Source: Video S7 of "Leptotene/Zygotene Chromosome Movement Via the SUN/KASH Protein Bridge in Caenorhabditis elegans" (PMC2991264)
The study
The authors film the inner nuclear envelope protein SUN-1, tagged with GFP, in germline nuclei of living, levamisole-immobilised adult C. elegans hermaphrodites during early meiotic prophase. They compare normal worms with mutants in chromosome pairing, synapsis and recombination genes. SUN-1::GFP marks the nuclear envelope and forms brighter aggregates, small (foci) or large (patches), taken to be sites where chromosome ends attach.

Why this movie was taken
It shows the syp-2(ok307) mutant, which lacks a central-region component of the synaptonemal complex. The nuclei are from the proximal (second) half of the transition zone (leptotene/zygotene), which is prolonged in this mutant; another movie covers the distal half. Three enlarged, independent nuclei are shown side by side in greyscale, GFP only; chromatin is not labelled. Images are maximum projections of optical sections 1 µm apart. The methods give one stack every 5 s for 15 min, but the file has 90 frames, so the real time per frame is uncertain. Scale bar 2 µm.

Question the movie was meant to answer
How do SUN-1::GFP aggregates behave over time in these nuclei without SYP-2?

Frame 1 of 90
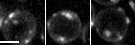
In these meiotic nuclei, chromosome ends are probably gripped at the envelope by clusters of SUN-1, in a mutant where pairing cannot be sealed by synapsis. From other work, each worm chromosome attaches through the pairing centre near one end. SUN-1 in the inner membrane binds the KASH protein ZYG-12 in the outer membrane, and ZYG-12 engages dynein on cytoplasmic microtubules. The bridge lets cytoskeletal force move chromosome ends along the envelope, where they meet, group and part while homologues are sorted. Normally, a synaptonemal complex then zips matched homologues together and this stage ends. Without SYP-2 the central region cannot assemble, so the movie asks whether SUN-1 aggregates stay mobile and keep joining and separating.

At the start, all three nuclei have SUN-1 concentrated in several aggregates over a faint envelope-wide pool. The middle nucleus carries a large patch with a brighter main body and a smaller lobe, perhaps several attachment sites gathered together, plus another patch on the opposite side and small foci between. The left nucleus also mixes an elongated patch with foci, while the right has its aggregates more spread out. Spots inside the outline probably sit on the upper or lower envelope, flattened by projection. One frame cannot show movement, nor which chromosomes share a patch.

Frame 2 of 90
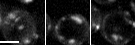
Most of the change here belongs to whole nuclei being displaced, not to chromosome ends being pulled along the envelope. All three nuclei lurch the same way together, the middle one by about 0.85 µm, probably because the worm or gonad moved while the stack was being taken. Sections collected before and after such a lurch no longer line up, so a projected contact or split in this frame could be false.

Measured against its own outline, the middle nucleus keeps its arrangement: the large patch, the small foci on its flank and the opposite patch stay in nearly the same order. Within the large patch, SUN-1 is spread more evenly across the former body and lobe, which a tilt or the lurch itself could produce.

In the right nucleus, a weaker aggregate lies against the lower patch where the two were spaced before, and another spot is visible beside the flank focus. In the left nucleus, the upper patch appears as several pieces, too changed to match reliably. None of these can yet be counted as local regrouping; the attachment sites need to be seen at rest again.

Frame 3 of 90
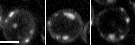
The nuclei settle back to where they started, and most attachment sites turn out to be where they were before the lurch, so the contacts and splits seen during it were probably misaligned sections rather than chromosome ends regrouping. The right nucleus again has one bright flank spot and a weaker focus well clear of its lower patch, and the left nucleus again has a single compact upper patch.

Against that restored background, a few real changes stand out from the first frame. In the left nucleus, the inner focus has slid about 0.4 µm away from the upper patch, opening their spacing from about 0.8 to 1.25 µm, while the far-side pair keeps its 1.05 µm spacing. In the right nucleus, the lower patch and its neighbouring focus have drawn closer, from about 1.4 to 1.1 µm. In the middle nucleus, a small focus now lies about 0.85 µm from the opposite patch, while the large patch stays intact.

Some sites move while others in the same nucleus hold still, as expected if chromosome ends still slide along the envelope without SYP-2. Dynein pulling is a likely cause, though not visible here.

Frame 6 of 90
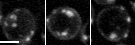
SUN-1 aggregates keep regrouping in several directions without SYP-2, which suggests chromosome ends are still being moved separately along the envelope. In the middle nucleus, the small focus near the opposite patch closes from about 0.85 to 0.6 µm and now nearly touches it. The large patch again shows a small lobe joined to a bigger body by a dimmer neck, so it probably contains at least two groups of attachment sites. They stay linked, which suggests a durable hold.

In the right nucleus, the focus beside the lower patch moves slightly farther off, to about 1.3 µm, then stalls, reversing its recent approach. The flank spot stays single, as it began. In the left nucleus, the upper patch leaves the rim and approaches the inner focus, mostly in the last step, and becomes broader and uneven. It may be sliding onto the near or far surface, though a tilt could contribute.

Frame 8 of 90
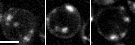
SUN-1 clusters here change partners rather than simply accumulating, so contacts made without SYP-2 seem easily lost. In the middle nucleus, the focus closing on the opposite patch turns back, from about 0.6 to nearly 0.9 µm. The large patch does the reverse: its lobe is still distinct one frame earlier, then disappears into a single compact, brighter body. Both patches shift the same way across the nucleus, so some rolling is likely, and viewing the large patch edge-on may add brightness. Rolling alone would not easily hide a lobe beside the body, so coalescence is probable.

In the left nucleus, the upper patch leaves the inner focus and moves nearly 0.5 µm toward the rim focus, stretching midway and then compacting, as if pulled along the envelope. In the right nucleus, the focus that had stalled comes back toward the lower patch, to about 1.1 µm. These reversals fit force that changes direction, probably from dynein.

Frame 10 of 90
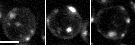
Chromosome attachment sites continue to separate as readily as they meet, so this interval extends the pattern of transient contacts without SYP-2. In the middle nucleus, the small focus and the opposite patch drift further apart, from nearly 0.9 to about 1.1 µm. The focus fades into a weak smear while the patch becomes compact and brighter. Its SUN-1 may be dispersing into the envelope pool, but an axial shift could also dim it. The large patch remains a single body, supporting the coalescence proposed earlier.

In the left nucleus, the upper patch reverses and slides away from the rim focus, from about 0.7 to 1.0 µm, while the pair on the far side keeps its spacing. This uneven movement favours local pulling over whole-nucleus drift. In the right nucleus, the lower patch moves inward from the rim by about 0.3 µm and spreads, mostly in the first step, while its neighbouring focus barely shifts. It has probably slid onto the near or far surface, where it is seen face-on, though some tilt may contribute.

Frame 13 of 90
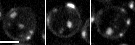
Individual attachment sites keep being pulled different ways, which weighs against whole-nucleus rolling as the main cause. In the middle nucleus, the opposite patch travels almost 0.6 µm toward the large patch, mostly in the last step, while a small upper focus and the outline shift much less. It dims and lengthens along its path, as if dragged. The weak smear first approaches it to about 0.8 µm, then is left about 1.1 µm behind. Because the smear persists, its SUN-1 has not fully dispersed. The large patch stays single.

In the left nucleus, the inner focus stretches and slides about 0.5 µm away from the upper patch, then recoils slightly, while the far-side pair tightens from about 0.9 to 0.7 µm. In the right nucleus, the lower patch and its neighbour approach to about 1.0 µm, then part to 1.3 as the patch moves inward and rounds up. The flank spot remains single. Without SYP-2, motion probably persists through changing dynein pulls, though axial sliding could mimic some spacing changes.

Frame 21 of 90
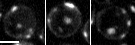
Attachment sites without SYP-2 keep sliding, but this interval brings no clear merging or splitting; clusters shift position and largely keep their membership. In the left nucleus, the upper patch sweeps along the envelope, fastest soon after the start, then reaches the rim and ends about 1.9 µm from the inner focus instead of 1.4. The far-side pair keeps its 0.7 µm spacing, which again favours local pulling over rolling. The patch's final bright, narrow form probably reflects an edge-on view rather than added SUN-1.

In the middle nucleus, the opposite patch continues about 0.4 µm toward the large patch while the rim foci hardly move. It spreads and dims, perhaps loosening or turning face-on. The weak smear persists, and the large patch stays whole.

In the right nucleus, the lower patch briefly stretches and lurches from its neighbour, from 1.3 to 1.7 µm, then gradually returns to 1.3. That fits a brief dynein pull followed by relaxation or an opposing pull, perhaps from chromatin.

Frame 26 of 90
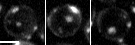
The largest cluster of chromosome attachment sites moves as one unit, showing that SUN-1 groups without SYP-2 can be held together yet remain mobile. In the middle nucleus, the large patch stays nearly still, then slides about 0.7 µm along the rim in the last step without splitting. The opposite patch and small upper focus barely follow, so local pulling, probably by dynein, fits better than rolling. The two patches close from about 1.6 to 1.15 µm. Midway, the opposite patch dims and trails a faint tail toward the weak smear; it then compacts as the smear separates, suggesting a brief contact or loose SUN-1 between them.

In the left nucleus, the far-side pair parts from 0.7 to about 1.2 µm, mostly early as one focus moves to the rim, so their long association was not permanent. In the right nucleus, the lower patch's neighbour jumps more than 0.5 µm along the rim in the first step. The envelope there is then drawn out into a taper with the focus at its tip, so the pull probably deforms the membrane as well as moving the site. The pair's spacing dips to 1.15 µm, then opens to about 1.5, while the upper focus weakens through dispersal or an axial shift.

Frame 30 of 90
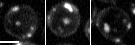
The largest attachment cluster reverses course, so its hold on the envelope stays mobile and the pull on it changes direction quickly. In the middle nucleus, the large patch slides about 0.4 µm farther along the rim over the first two steps, turning as it goes, then travels about 1 µm back in the last two. The small upper focus and the opposite patch move far less, so rolling explains little. The patches part from about 1.15 to 1.45 µm. The large patch ends as a bent body with a trailing lobe; it is probably a flexible group of attachment sites under uneven pull, likely from dynein. Faint spots near the rim behind it probably are not SUN-1 shed by the patch, because weak spots already lay there before it passed over them.

In the left nucleus, the far-side pair snaps back from 1.2 to about 0.9 µm in the first step and ends near 0.8 without fusing, so its separation was reversible. In the right nucleus, the lower patch steadily draws away from its neighbour, from 1.5 to about 1.7 µm, and elongates, while the upper focus persists and nears the flank spot.

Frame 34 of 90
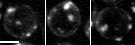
The large attachment clusters keep getting pulled back and forth, and now two of them come apart into lobes, so SUN-1 patches without SYP-2 are probably loosely joined groups. In the left nucleus, the upper patch glides about 0.5 µm along the rim, stalls, then runs about 1 µm back in the last two steps, while the inner focus barely moves. The far-side pair drifts apart again, from 0.8 to 1.1 µm.

In the middle nucleus, the patches part to about 1.85 µm, then close to 1.3 as the opposite patch slides up, leaving the weak smear behind. Because the rim foci hold still, dynein pulling on individual clusters remains likelier than rolling. The large patch ends as a compact body with a dimmer lobe toward the rim, where the envelope looks peaked, perhaps tugged outward.

In the right nucleus, the lower patch becomes two-lobed but not split, and the upper focus slides to the rim without joining the flank spot.

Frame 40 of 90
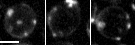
Two large groups of attachment sites meet in the middle nucleus, so clusters in this mutant can still find each other and join after a long separation. The opposite patch first loosens and dims, then jumps toward the large patch as a compact, much brighter body, closing from about 1.2 to 0.8 µm in one step. It keeps approaching more slowly and ends joined to it in a lobed mass. Fusion is possible, but so is overlap in projection, and the top of the mass is cropped. Meanwhile, a faint rim focus beside the weak smear brightens on the far side, and the envelope there is drawn to a point, as if that site were pulled outward. Rolling could move these two apart if they lie on opposite surfaces, but it should also carry the large patch off the rim, where it stays.

In the left nucleus, the far-side pair holds near 1.0 µm, then parts to about 1.6, mostly in the last step. In the right nucleus, the two lobes of the lower patch blend again as it shifts toward the rim, so that split was not completed.

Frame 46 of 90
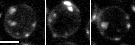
The joined mass in the middle nucleus starts to come apart again, so even a meeting of its two largest attachment clusters is not sealed without SYP-2. The mass is a single body at first, then a lobe is pulled inward and its neck narrows over several steps. By the end two bright bodies lie about 0.7 µm apart, with SUN-1 signal dipping between them by only about a third, so they are probably still bridged. Their earlier meeting was thus a reversible contact, or partly overlap. In the last step, an upper rim focus also slides toward its neighbour, closing from about 1.1 to 0.8 µm.

In the left nucleus, the inner focus holds still, then jumps about 0.6 µm in one step to lie beside a fainter spot, while the upper patch hardly moves. That fits a sudden local pull, probably by dynein. The far-side pair gradually closes from 1.6 to 1.3 µm.

In the right nucleus, the lower patch slips about 0.4 µm inward, mostly in early steps, while the flank foci stay put and separate.

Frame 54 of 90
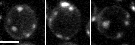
Contacts without SYP-2 remain weak, but the two large attachment clusters do not fully let go of each other. In the middle nucleus they stay about 0.7 to 0.9 µm apart; the gap almost fills in early, then deepens over the last steps. In the final step the inner body swings round to lie along the rim beside the other, smaller and dimmer, possibly because some SUN-1 disperses or joins the larger body, though a turn of the pair in depth could contribute. Two lower rim foci also close from 1.2 to 0.9 µm, mostly in the last few steps.

In the left nucleus, the inner focus leaves its fainter companion early, briefly trailing a dim streak, reaches about 1.3 µm from it, then recoils to 1.0 in the last step. The upper patch slides about 0.7 µm along the rim the other way, in bursts, lengthening and then compacting. The far-side foci barely move, so separate dynein pulls probably explain this better than rolling.

In the right nucleus, the flank foci approach to about 0.6 µm, then part slightly without fusing.

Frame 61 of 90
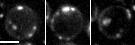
Attachment clusters now show the same pattern at several sites: they part, come back together and part again, so contacts recur without becoming permanent when SYP-2 is missing. In the middle nucleus, the two bright bodies jump to about 1.0 µm apart in the first step and hold there briefly. They then close until they touch at about 0.65 µm, and end with a thin gap again. Their return suggests a lingering tether, perhaps chromatin or SUN-1 between them, but repeated pulling could also bring them back. The lower rim foci do the reverse, nearly merging into one band early, then separating to 0.9 µm.

In the right nucleus, late on, the largest patch darts more than 0.5 µm across the nucleus in two steps and then about halfway back. In the same steps the flank foci stretch to about 1.1 µm, then draw together into one bright, two-lobed streak farther up the rim; whether they fuse is unclear. The focus at the bottom moves much less, so local pulls, probably by dynein, fit better than rolling. A faint focus re-emerges beside that lower one; it was already present nearby, so it probably had only run up against it.

In the left nucleus, the far-side pair widens briefly to 1.4 µm, then tightens to 0.9.

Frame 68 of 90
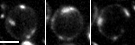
Gathering prevails over this interval: attachment sites come together at three places, though earlier reversals warn against calling any union permanent without SYP-2. In the right nucleus, the flank foci blend into one smooth rod within two frames and keep that form, so fusion is now likelier. In the middle nucleus, a small upper rim focus holds still, then slides in late until it lies against the large mass, where it can no longer be told apart; it may have joined or merely lie alongside. The mass's two bodies meet, briefly part and end as one bent band. In the left nucleus, the inner focus gradually closes on its fainter companion until they form a two-lobed body.

Separation also continues. The right nucleus's lowest focus draws away from its faint companion, from 0.6 to 1.1 µm, mostly midway. Its largest patch slides to the rim and brightens, probably by compaction or an edge-on view. The left far-side pair closes to about 0.5 µm midway, then parts to about 0.8 µm with a dim bridge between. These opposing movements still favour separate pulls, probably by dynein.

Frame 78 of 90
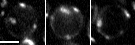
Attachment sites both lose and gain partners here, so the gathering in the last interval did not lock the clusters together. In the middle nucleus, the small focus that had slid against the bent mass shows again as a separate spot at its inner edge for a few frames, so the two had not fused; it is then lost against the mass. The mass meanwhile resolves into two bodies about 0.7 µm apart, and the smaller one jumps along the rim in the last step, opening a clear 1.2 µm gap while the larger stays put. On the opposite rim, one focus slides into its neighbour, which barely moves, and they end as a single spot, a possible fusion.

In the right nucleus, the lowest focus glides about 0.8 µm in small steps toward the largest patch, which itself slides about 0.4 µm along the rim, while the faint companion is left behind. The flank rod remains whole, strengthening the case for fusion. In the left nucleus, the far-side pair parts from 0.8 to 1.5 µm before its lower focus is lost against a neighbouring nucleus. The nearly stationary upper patch argues against rolling, so separate pulls, probably by dynein, remain likely.

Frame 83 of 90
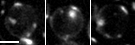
The largest attachment cluster in the middle nucleus returns to its partner, so their recent separation was another reversible excursion without SYP-2. It slides inward from the rim over the first two steps, closing the 1.2 µm gap to about 0.65 µm, then holds there with a thin dark line still between them. It rounds up and brightens, probably compacting, though a face-on view could contribute. A small focus is uncovered where its trailing end had been and remains about 1 µm away; it may be sites left behind by the pull, or the small focus that had lain against the mass. The focus at the bottom becomes two-lobed, so its merger may have been only a loose contact.

In the left nucleus, the far-side pair's lower focus reappears, about 1.2 µm from its partner, as the upper patch glides 0.5 µm along the rim and lengthens. In the right nucleus, the flank rod stretches, then slides about 0.6 µm as a unit, nearly all in the last step, again supporting fusion. The lowest focus's faint companion follows at last, sliding about 0.4 µm along the rim and brightening until it matches it, and their spacing closes from 1.5 to 1.2 µm. Separate dynein pulls still probably explain these mixed movements.

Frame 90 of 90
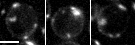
SUN-1 clusters are still changing partners as the movie ends, with no sign of settling into a fixed arrangement without SYP-2. In the middle nucleus, the larger bright body swings about 0.5 µm around its rim partner, mostly in one step near the end, and the dark line between them fills in only partly in the last frames. The small upper focus hardly moves, so local pulling fits better than rolling. Given the earlier separations, this is probably another contact rather than a lasting fusion. The two-lobed bottom focus compacts into one spot, so those sites still hold together, if loosely.

In the right nucleus, the lowest focus turns back, so it and its now equally bright companion converge along the rim from both sides, closing gradually from about 1.2 to 0.75 µm. The flank rod slides without splitting, the most durable likely fusion here. In the left nucleus, the far-side pair instead parts from 1.2 to 1.6 µm, and the two-lobed inner body abruptly pivots while staying joined. Dynein probably keeps moving chromosome ends in a stage that synapsis cannot close, though neither chromatin nor a normal nucleus is shown for comparison.

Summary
In worm meiosis, SUN-1 in the inner nuclear membrane links chromosome ends through ZYG-12 to dynein, so cytoplasmic force can move them while homologues are sorted [PMC6823321]. Normally synapsis secures the matches; without SYP-2 it cannot, and SUN-1 aggregates persist far into the gonad [PMC3591285]. Times are given as frames because the interval is uncertain (5 s per frame would total about 7.5 min).

All three nuclei began with SUN-1 in several patches and foci, and all still had them at frame 90. A lurch of all three nuclei at frame 2 was motion of the sample and reversed by frame 3. Afterwards clusters slid, paused, jumped and reversed while neighbours barely moved, so local pulling, probably by dynein, fits better than rolling. In the middle nucleus, the large patch slid along the rim as one unit and back around frames 25–32, met the opposite patch by frame 40, then repeatedly separated from and returned to it through frame 90. In the left nucleus, the far-side pair widened and narrowed without clearly fusing. In the right nucleus, flank foci joined between frames 61 and 63 into a rod that persisted, and earlier (frames 23–33) the envelope was drawn out to a focus at its tip.

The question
SUN-1::GFP aggregates stay mobile and keep meeting, joining and parting throughout, with no sign of stopping or settling into a fixed arrangement. The clearest cases are the middle nucleus's two large clusters (joined at 40–44, still bridged at 46–51, about 1 µm apart at 55–57, touching at 60, 1.2 µm apart at 78, touching again at 90) and the left far-side pair (frames 26–40 and 78–90). The right flank rod (63–90) shows that some unions last longer.

The movie answers the question partly. Continued movement is clear, but projection can mimic fusion. Companion movies give a rough scale: after 10 frames the SUN-1 pattern correlates with itself at 0.5–0.6 here and 0.6–0.7 in the distal syp-2 nuclei, against about 0.85 for the nearly static foci of SUN-1(G311V) and about 0.2 for the normal SUN-1::GFP nuclei. The mutant is therefore far from immobile, but whether it is slower than normal cannot be settled from three crowded normal nuclei with different background and uncertain timing. Without chromatin label, chromosome partners remain unknown, and dynein's role is inferred.

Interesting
1. Some partners return repeatedly. The middle nucleus's large bodies and the left far-side pair part and re-approach, perhaps held by chromatin or weak pairing-centre contacts. Moderately sure of the recurrence, unsure of a tether. Label individual pairing centres (HIM-8 or ZIMs) with SUN-1 and ask whether returning partners are homologues.

2. Unions differ in durability. The right flank rod slid as a unit from frame 63, whereas other contacts broke. At 5 s per frame it lasted over 2 min, within the 1–3 min usual for grouped chromosome ends in other work [PMC6823321], so it need not be a special union. It might hold paired homologues, or several unrelated ends. Fairly sure it stayed whole, unsure why. Compare contact lifetimes for labelled matched and unmatched pairing centres, using finer optical sections.

3. Motion comes in pauses and sudden jumps (left inner focus, frames 45–46; middle rim body, frames 77–78; right flank rod, frames 82–83). Jumps of 0.5–0.7 µm per frame would be 100–140 nm/s at 5 s, within published speeds for these ends [PMC6823321]. Motors may engage intermittently, or chromatin may resist and then yield. Moderately sure of the jumps; depth changes could contribute. Track in three dimensions at faster, known intervals, with and without acute dynein or microtubule inhibition.

